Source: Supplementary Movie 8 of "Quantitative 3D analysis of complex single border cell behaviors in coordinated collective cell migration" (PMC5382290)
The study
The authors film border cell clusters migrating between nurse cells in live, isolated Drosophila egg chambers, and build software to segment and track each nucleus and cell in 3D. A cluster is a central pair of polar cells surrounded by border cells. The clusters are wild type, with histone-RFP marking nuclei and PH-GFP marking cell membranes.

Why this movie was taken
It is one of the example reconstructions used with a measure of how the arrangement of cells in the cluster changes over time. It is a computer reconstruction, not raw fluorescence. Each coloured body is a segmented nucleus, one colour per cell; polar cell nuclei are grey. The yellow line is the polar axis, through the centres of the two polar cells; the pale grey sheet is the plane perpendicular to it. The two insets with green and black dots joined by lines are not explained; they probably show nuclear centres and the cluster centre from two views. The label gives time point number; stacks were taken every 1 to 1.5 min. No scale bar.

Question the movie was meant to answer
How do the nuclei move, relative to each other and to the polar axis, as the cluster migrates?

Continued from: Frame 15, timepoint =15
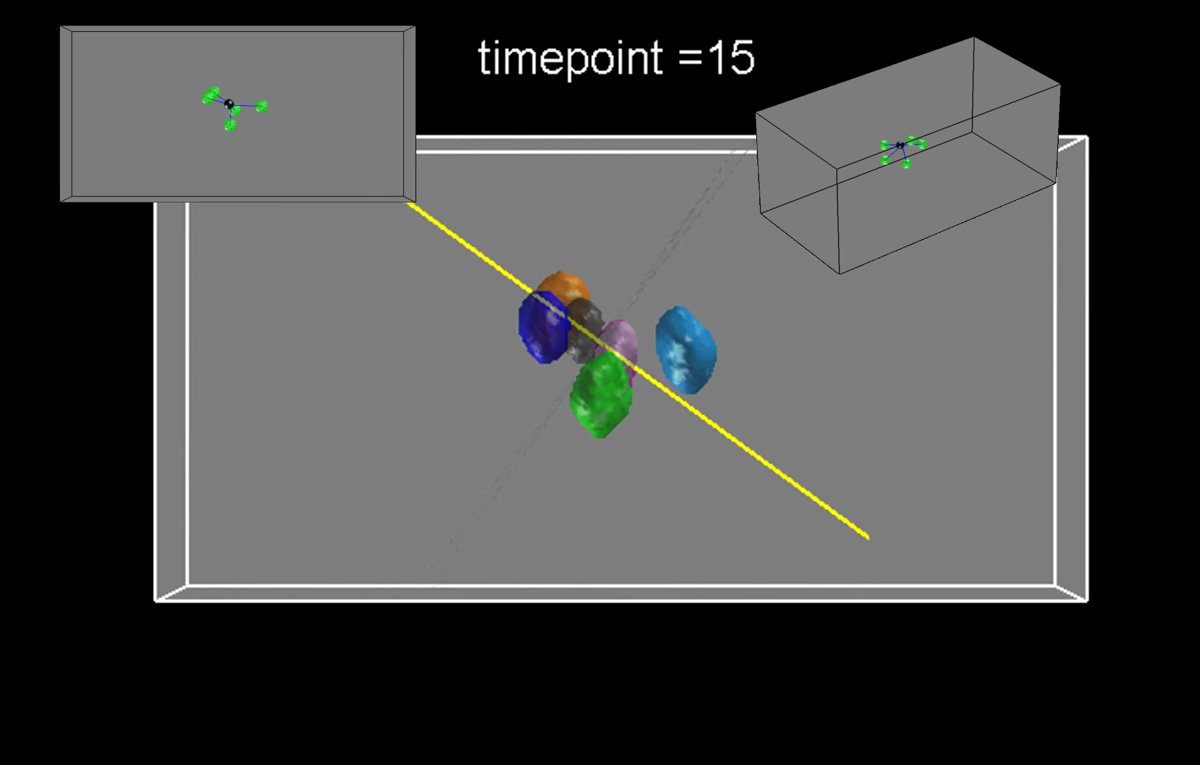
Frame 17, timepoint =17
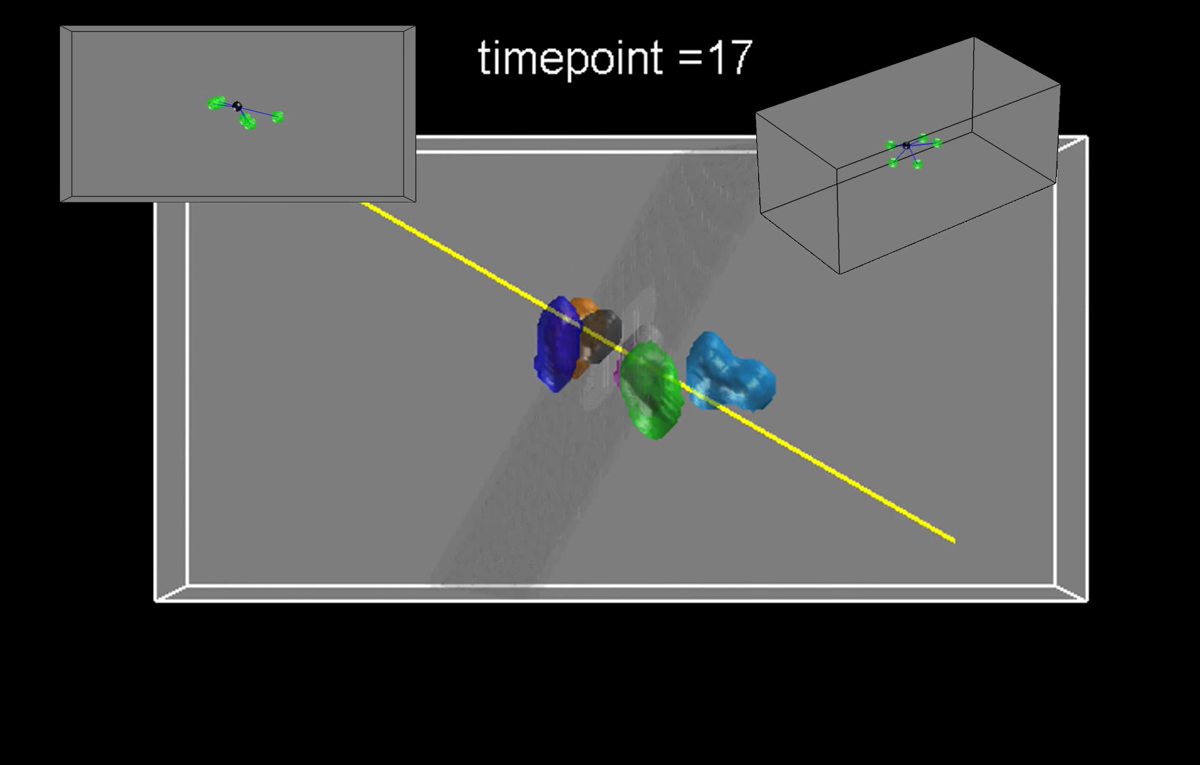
The cluster advances by about a third of a nuclear width and stretches as it goes, with its front outrunning its rear. The lone and lower nuclei each move about 0.8 nuclear widths, while the upper and crowded-side nuclei move much less; the crowded-side one barely starts until the second step. The lone cell thus outpaces the rear again, supporting its role as leader.

Its nucleus also becomes bent and two-lobed, reaching forward. It may be squeezing between nurse cells, but faulty segmentation is possible. Its trailing edge advances too, so the displacement is not just the new lobe. The crowded-side nucleus narrows along the travel direction, perhaps from compression at the rear.

The roll of the followers slows to about 10 degrees, close to what can be resolved. The side nucleus keeps its depth and its height relative to the cluster; it almost disappears because the lower nucleus, well separated from it in depth, advances across its front. At the rear, the upper nucleus sinks further behind the crowded-side and trailing polar nuclei, so its lower end now shows on their far side.

The polar axis steepens briefly, then swings about 13 degrees toward the travel direction and tilts in depth, probably because advancing neighbours pull unevenly on the polar cells.

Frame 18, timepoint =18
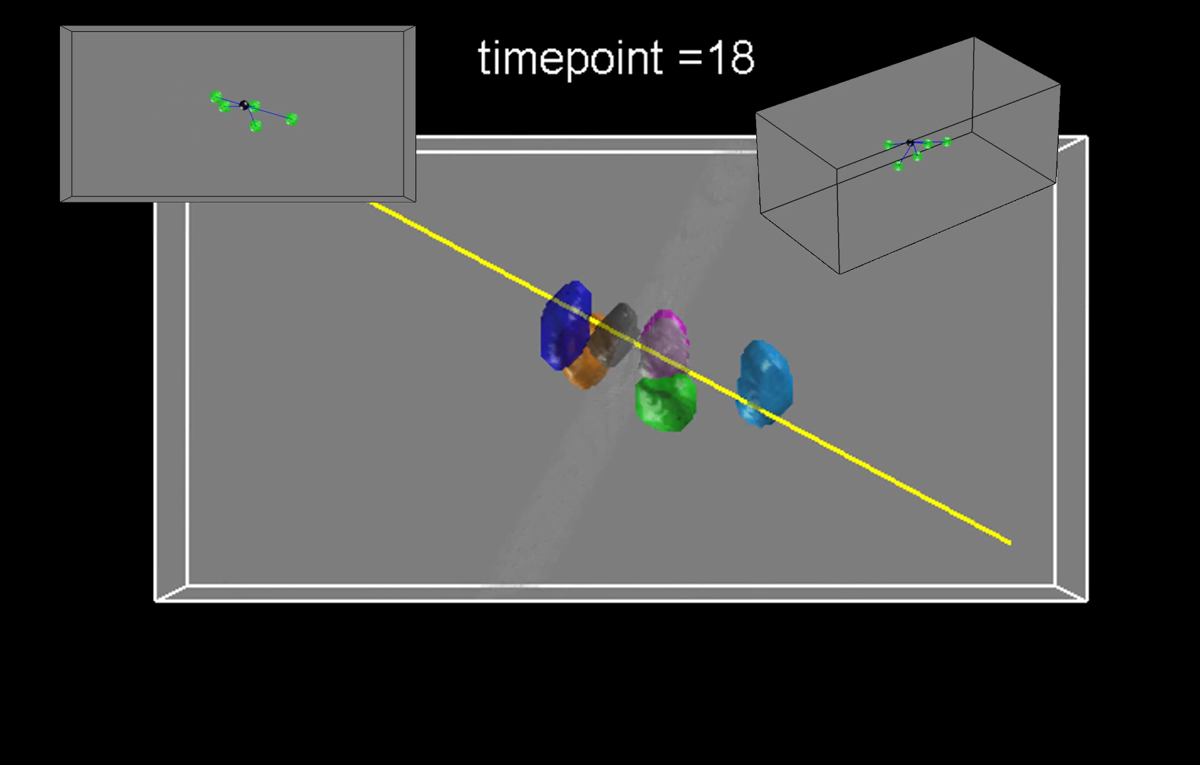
The cluster advances another third of a nuclear width or so, and its leader pulls farther ahead. The lone nucleus moves about 0.6 nuclear widths while the rear pair moves much less, so a clear gap opens behind it. Its bent shape is gone: the rear edge moved about three times as far as the front, as if the nucleus squeezed forward and its trailing lobe then caught up. A faulty outline at timepoint 17 would look similar.

The followers stop turning together. The side nucleus moves forward and back up to the axis line, now overlapping the leading polar nucleus, and it and the lower nucleus approach each other in depth, against the earlier roll. At the rear, the upper nucleus drops below the crowded-side one as that one rises, which continues the roll. The front and rear pairs thus turn in opposite senses, which requires slip between them or nuclei moving within cells. The lower nucleus lost its top in the same step, so segmentation may have exaggerated the front pair's reversal.

The polar axis keeps its direction, but its plane narrows as the depth tilt levels, so neighbours rearrange without turning the core in this view.

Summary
Border cells carry two polar cells between nurse cells. In other work, polar-cell cytokine recruits them (PMC8129793), PVR and EGFR guide them through Rac1 (PMC9556596), and E-cadherin gives grip and cohesion. This movie shows only nuclei.

The cluster first reorients almost in place, then travels while rolling. Over timepoints 1–7 (about 6–9 minutes) the polar axis turns by roughly 90 degrees in this view, the border cells follow only partly, and two crowded cells pivot past each other at different depths (3–5). The cluster centre barely moves. Over 7–18 (about 11–16 minutes) the centre advances about two nuclear widths toward the lone cell's side, in uneven steps, and the axis swings back by about 35 degrees, closer to the travel direction. Between 7 and 15 the follower nuclei also roll about 75 degrees around the line toward the lone cell.

The lone cell stays foremost throughout, near the axis of this roll, so it is probably the leader. By 18 the cluster is drawn out: the leader is well ahead, two cells flank the leading polar cell and two trail. Guidance, traction and adhesion would explain this, but none is visible.

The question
Largely answered for nuclei. They share a net advance and, from 7 to 15, a common roll: one rigid rotation accounts for about 90% of their relative motion. Much apparent place-changing is this roll in projection: the side nucleus drops behind the core as the lower one comes forward in front of it, and the upper nucleus passes behind the rear. Other steps are not rigid. At 4–5 the crowded pair pivots while the others barely move, and at 17–18 front and rear pairs turn oppositely. In the plane of view the polar axis turns much more than its shell, most clearly between 5 and 7. The front position never changes hands.

Depth comes from two small inset views, the axis rests on two close centres, and outlines are sometimes faulty. Nuclei can also move within cells, so exchanges of whole cells remain unproven.

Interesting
The core's large turn precedes travel, whereas the shell's clearest roll accompanies it. Unbalanced side pulling may turn the cluster while one cell tows it; in nonstop mutants, protrusions shifted to the sides go with tumbling (PMC8129793). Fairly sure of the sequence and roll; the cause is a guess from one cluster. Image a Rac sensor with 3D tracking, and photoactivate Rac on one side of a follower.

The leader's nucleus bends forward at 17, then its rear catches up by 18. It may be squeezing through a gap between nurse cells. Low confidence, since a single faulty outline would look the same. Check raw histone-RFP and PH-GFP at faster intervals, then alter lamin levels in border cells.

One follower starts near the viewer on the axis line, rises over the top and ends behind the core, below its crowded neighbour, yet stays close to that neighbour. Followers can thus circle the core behind a fixed leader without the pair separating. Fairly sure of the path, unsure whether whole cells moved with their nuclei. Track PH-GFP outlines, photoconvert single cells, and reduce E-cadherin mosaically in followers to test whether contacts keep the roll coherent.

